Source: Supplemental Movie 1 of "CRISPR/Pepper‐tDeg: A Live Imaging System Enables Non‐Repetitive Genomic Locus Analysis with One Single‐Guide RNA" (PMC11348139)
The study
The authors build a dCas9 labelling system in which a guide RNA carries Pepper aptamers that bind a fluorescent protein fused to a degron (tDeg), and compare it with the conventional MS2-MCP system in living human cells.

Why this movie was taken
It is one of a pair (with Movie S2) following telomeres in HEK293T cells. One telomere-targeting guide RNA carries both an MS2 and a Pepper loop, so the same telomeres can be imaged in two channels. This movie is the MS2-MCP channel: MCP-BFP, a blue fluorescent protein that binds the MS2 loop and is fluorescent whether bound or not, shown here in grey. Single panel, confocal; in the related figure, dashed circles mark individually tracked telomeres. There are 60 frames. The methods give 3.313 s per frame (about 199 s in all), but the printed clock runs from 0 to 59 sec, so the true timing is unsure. Scale bar 5 µm.

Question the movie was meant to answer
How do individual labelled telomeres behave over time in a living cell, as seen in this channel?

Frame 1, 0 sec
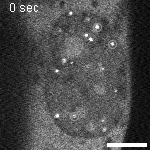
The system is the interphase nucleus of a living HEK293T cell, with its chromosome ends lit up by an RNA-guided tag. dCas9 cannot cut, but its guide RNA directs it to the TTAGGG repeats. Because each telomere repeats that sequence over kilobases, many complexes can load side by side, each guide's MS2 loop recruiting MCP-BFP. Telomeres are tethered to long chromatin fibres, so in other live-cell work they mostly jiggle within small territories, driven by thermal and ATP-dependent forces. The movie tests how far individual telomeres wander, and whether this label can follow them.

The nucleus is intact and about 15 µm long, with no condensed chromosomes. Roughly a dozen telomeres stand out in this optical section, a small share of those a HEK293T cell carries. Their unequal brightness probably reflects repeat length, dCas9 occupancy and depth of focus. Two lie less than 1 µm apart, either neighbours or possibly replicated sisters. Of the three circled, two are bright and one is faint.

MCP-BFP glows even when unbound, so it fills the cytoplasm and hazes the nucleoplasm, lowering contrast for weak telomeres. Rounded brighter patches are probably nucleoli, where MCP-BFP or guide complexes may collect. Motion cannot be judged yet.

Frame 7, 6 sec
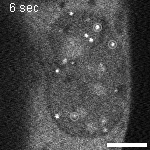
Telomeres are holding their places while jiggling slightly, as expected for chromosome ends tethered to long chromatin fibres. Over six frame intervals (6 s by the clock, about 20 s by the methods), most bright telomeres move only about 0.1 µm or less. Several shift the same way by similar amounts, so part of this may be slight drift or turning of the whole nucleus. The chromatin's own motion is therefore probably smaller still, and none of the telomeres shows a directed run.

The close pair stays separate, roughly 0.8 µm apart, which shows neither merging nor splitting but cannot tell sisters from neighbours. All three circled telomeres remain detectable, though the faint one barely rises above unbound MCP-BFP. Other weak foci flicker in and out, notably one beside a diffuse nuclear patch. Noise or small movements through the focal plane could explain this, so it is not evidence that dCas9 is detaching. The bright foci persist, consistent with stable multi-copy labelling.

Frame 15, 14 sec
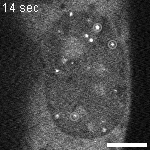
Telomeres remain confined, jiggling in place without exploring the nucleus. Over eight more intervals (8 s by the clock, about 27 s by the methods), the trackable telomeres end within roughly 0.1 µm of where they began, and the close pair stays about 0.8 µm apart. The small displacements no longer share one direction, so whole-nucleus drift explains little here. They are compatible with local chromatin motion, though close to the localization limit.

Brightness varies more than position. The faint circled telomere barely clears the unbound MCP-BFP through 10 s, then stands out from 11 to 14 s. So quick a gain fits noise or a small axial shift toward the focal plane better than fresh loading of many complexes, because in other cells bound dCas9 turns over slowly, with residence times of hours (PMC12805899). The neighbouring telomere at the nuclear edge stays bright until dimming at 14 s; a similar axial shift is possible, but one frame cannot establish lasting label loss. The nucleoplasmic haze has fallen about 7% since the start, so MCP-BFP is probably bleaching slowly. The brightest telomeres saturate the display, so their steady look cannot rule this out.

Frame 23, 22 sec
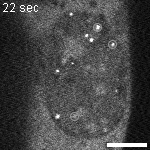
Telomeres stay confined to their small territories. Over another eight intervals (8 s by the clock, about 27 s by the methods), most end 0.03–0.1 µm from where they were, nearly all shifted the same way. The large diffuse nuclear patch, probably a nucleolus, moves with them, so much of this is drift of the whole nucleus or cell. The close pair keeps its 0.8 µm spacing.

The telomere at the nuclear edge that had dimmed at 14 s regains brightness by 16 s and is strong at 22 s, which favours movement back into focus over lasting label loss. Its circled neighbour, about 2 µm away, fades at 17 s, returns by 18–21 s, then nearly disappears into the unbound MCP-BFP at 22 s. Opposite changes so close together cannot come from bleaching or a uniform focus shift; independent axial chromatin motion or slight nuclear tilt is likelier, with noise contributing for the weak spot. Two other weak foci, one beside the large diffuse patch and one near the lower pole of the nucleus, also fade towards the end of this interval. The earlier recoveries suggest dCas9 remains bound, though these latest losses are unresolved.

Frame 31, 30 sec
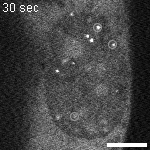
The telomeres remain tethered, but several weak ones now sink together. Over eight more intervals (8 s by the clock, about 27 s by the methods), most end within about 0.15 µm of where they were, with several shifted the same way, so slight nuclear movement probably contributes. The close pair fluctuates between about 0.73 and 0.81 µm, with no convergence.

The faint circled telomere lost at 22 s does not recover. It stays at about half its earlier strength, weakest near the end, and is too close to the unbound MCP-BFP haze to track reliably. Two weak foci near the lower pole and the weak telomere at the far nuclear edge fade too. Together these four fall to about 60% of their starting strength by 28–29 s, even allowing for the slow loss of the haze. The lower-edge telomere drops sharply at 29–30 s, its second fade, and the one at the opposite end is also dim then, while the close pair and the upper circled telomere persist. The lower-pole foci fade in the paired Pepper channel as well, which makes noise or MCP-BFP exchange alone unlikely. A slight tilt or axial shift carrying this part of the nucleus out of focus fits best, but label loss remains possible until they recover.

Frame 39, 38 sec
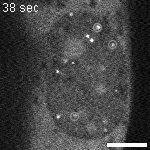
The telomeres remain confined, and the weak ones that sank together now come back. The two lower-pole foci, the weak far-edge telomere and the faint circled one climb from about 65% to almost 90% of their starting strength by 38 s, allowing for slow bleaching. The telomeres at the two ends of the nucleus also brighten together at 31 s, the lower-edge one within a single frame and at essentially the same place. A joint recovery at unchanged sites favours retained dCas9 returning to focus, probably through a slow tilt or axial shift of the nucleus, over lost complexes reloading.

Not every change is shared. The lower-edge telomere dips alone at 35 s before strengthening again. The circled telomere toward the nuclear edge dims at 34 s, recovers at 35 s and weakens again to 38 s, while the close pair stays bright. Local axial chromatin motion could add such flickers, as could noise.

Most telomeres end within about 0.1 µm of where they were, with no shared direction, and the pair holds at 0.72–0.8 µm.

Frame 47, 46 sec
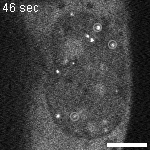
The telomeres are still tethered, and the circled one toward the nuclear edge now gives another case of signal lost and regained in place. Already weak at 38 s, it dims and blurs almost into the unbound MCP-BFP at 39–40 s, strengthens from 41 s, and by 44 s has regained most of its signal, ending within about 0.05 µm of where it was. Recovery at the same site again favours retained dCas9 on chromatin shifting through the focal plane, although this channel does not measure axial position.

The telomere at the upper end of the nucleus weakens from about 43 s while the lower-edge one stays bright. Bleaching has slowly dimmed the whole field, but it cannot account for changes this local and reversible. The weak telomere at the far edge flickers without a trend, and the faint circled one stands out briefly at 45 s.

Most telomeres end within 0.1 µm of their 38 s positions. The close pair holds at 0.72–0.8 µm, its spacing only jittering.

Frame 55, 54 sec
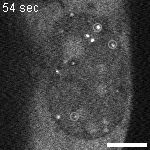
The telomeres stay confined to their own small patches of chromatin. Most end within about 0.1 µm of their 46 s positions. The lower-edge telomere shifts about 0.1 µm, mainly along the nuclear periphery, while the upper bright circled one hardly moves. Such unequal shifts point to local chromatin jiggle rather than whole-nucleus drift in this interval, though the steps remain near the localization limit. Each circled telomere stays inside its roughly 1 µm ring, which does not move over this interval. The close pair measures about 0.73–0.82 µm, so its spacing is still fluctuating without merging or separating.

The lower-edge telomere is somewhat weaker around 47–50 s, stronger at 51–53 s, then slightly weaker again, while the pair and the upper circled telomere remain bright. Small axial excursions of labelled chromatin could do this, as could noise; bleaching, which only dims, cannot explain the rise. The faint circled telomere is still detectable, but unbound MCP-BFP keeps its contrast low, so part of its apparent 0.1 µm shift may be noise.

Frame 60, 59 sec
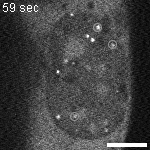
The telomeres finish the movie as they began it, caged in their own chromatin. Over the last five intervals (5 s by the clock, about 17 s by the methods), most end within 0.1 µm of where they were, and the close pair stays near 0.8 µm, so nothing here reveals whether they are sisters or neighbours.

The upper-end telomere, faint at 54 s, is clearly brighter at 57–58 s at the same site, adding another recovery that fits retained dCas9 shifting through focus. The circled telomere toward the nuclear edge nearly vanishes at 55 s, returns at 56 s, then stays weaker. The faint circled telomere stands out at 58–59 s but still barely exceeds unbound MCP-BFP. That haze has itself lost almost a fifth of its strength since the start, most of it early on, so slow bleaching underlies these local flickers without explaining them.

Across the whole movie no telomere shows a directed run, merging or splitting. Most have shifted together by about 0.2 µm, and the nuclear rim has shifted with them. Confinement fits tethered chromatin, probably jostled by thermal and ATP-dependent forces, which this channel cannot separate. For weak telomeres, the unbound-probe background makes tracking unreliable.

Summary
DCas9 is guided to the TTAGGG repeats at chromosome ends, and many complexes can load on one telomere. Each guide's MS2 loop recruits MCP-BFP, so local concentration makes the telomere stand out. MCP-BFP that is not on a telomere also fluoresces, hazing the nucleus and cytoplasm.

The printed 0–59 s probably counts frames: the paired Pepper movie shows the same telomeres on matching tracks over 60 frames, with a clock reading 0–195 s. Over that time the interphase nucleus stays intact and its telomeres remain caged, as expected of sites tethered to long chromatin fibres. Trackable ones end about 0.15–0.25 µm from where they began. Much of that is shared with the nuclear rim and the cell edge, so the whole cell or the stage drifted. With the shared part removed, the spread over most of the movie is only about 0.07 µm, part of it localization error. The close pair stays 0.7–0.85 µm apart.

Brightness changes more than position. The haze falls almost a fifth, probably by slow bleaching. On top of that, weak foci in the lower half of the nucleus sink together, to about 60% by 28–29 s, and largely recover by 38–41 s. The lower-edge telomere dips at 14–15 and 30 s, returning by 16 and 31 s; the circled telomere toward the nuclear edge nearly disappears at 39–40 and 55 s. Recovery in place favours retained dCas9 moving through focus, although axial position was not measured.

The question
Individual telomeres jiggle within small territories. None makes a directed run, and none is seen to merge or split. The movie answers this clearly for bright telomeres, as the 0, 30 and 59 s frames show: the upper circled telomere and the close pair persist almost in place. Slow, constrained motion is also what other live-cell studies of human and mouse telomeres report (PMC4560783).

For weak telomeres the answer is only partial. The faint circled one sinks towards the MCP-BFP haze at 17 s and from 22 to about 33 s, so its track is intermittent. A reliable rate of motion would need the frame interval confirmed and the drift subtracted, because single steps approach the localization limit. Alone, this channel cannot show whether Pepper-tDeg performs better.

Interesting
1. The close pair keeps its spacing from 0 to 59 s. They could be replicated sister telomeres or neighbours from different chromosomes; I cannot choose between them. An S/G2 marker plus chromosome-specific subtelomeric labels would separate these.

2. The slow, shared dimming and the brief flickers may have different causes. Two lower-pole foci also fade in the Pepper channel at the same time, as a slight tilt or focus shift would produce. The lower-edge telomere's brief dips have no clear counterpart there, so noise, a different focal depth or timing between channels, or changes in MCP-BFP itself remain possible. Fast z-stacks in both channels, with fixed cells for comparison, would tell.

3. Two small foci lie beside the large diffuse patch, probably a nucleolus. They might be short-arm telomeres of acrocentric chromosomes, whose sequences just beyond the ribosomal DNA lie in heterochromatin around nucleoli (PMC6942050). This is a guess: one optical plane could place them there by chance. They might not be telomeres at all, since in HEK293T cells MS2-bearing guides can form foci without dCas9 that miss the telomere protein TRF1 (PMC5863892). TRF1 co-labelling, a nucleolar marker and 3D distances across many cells would test both.

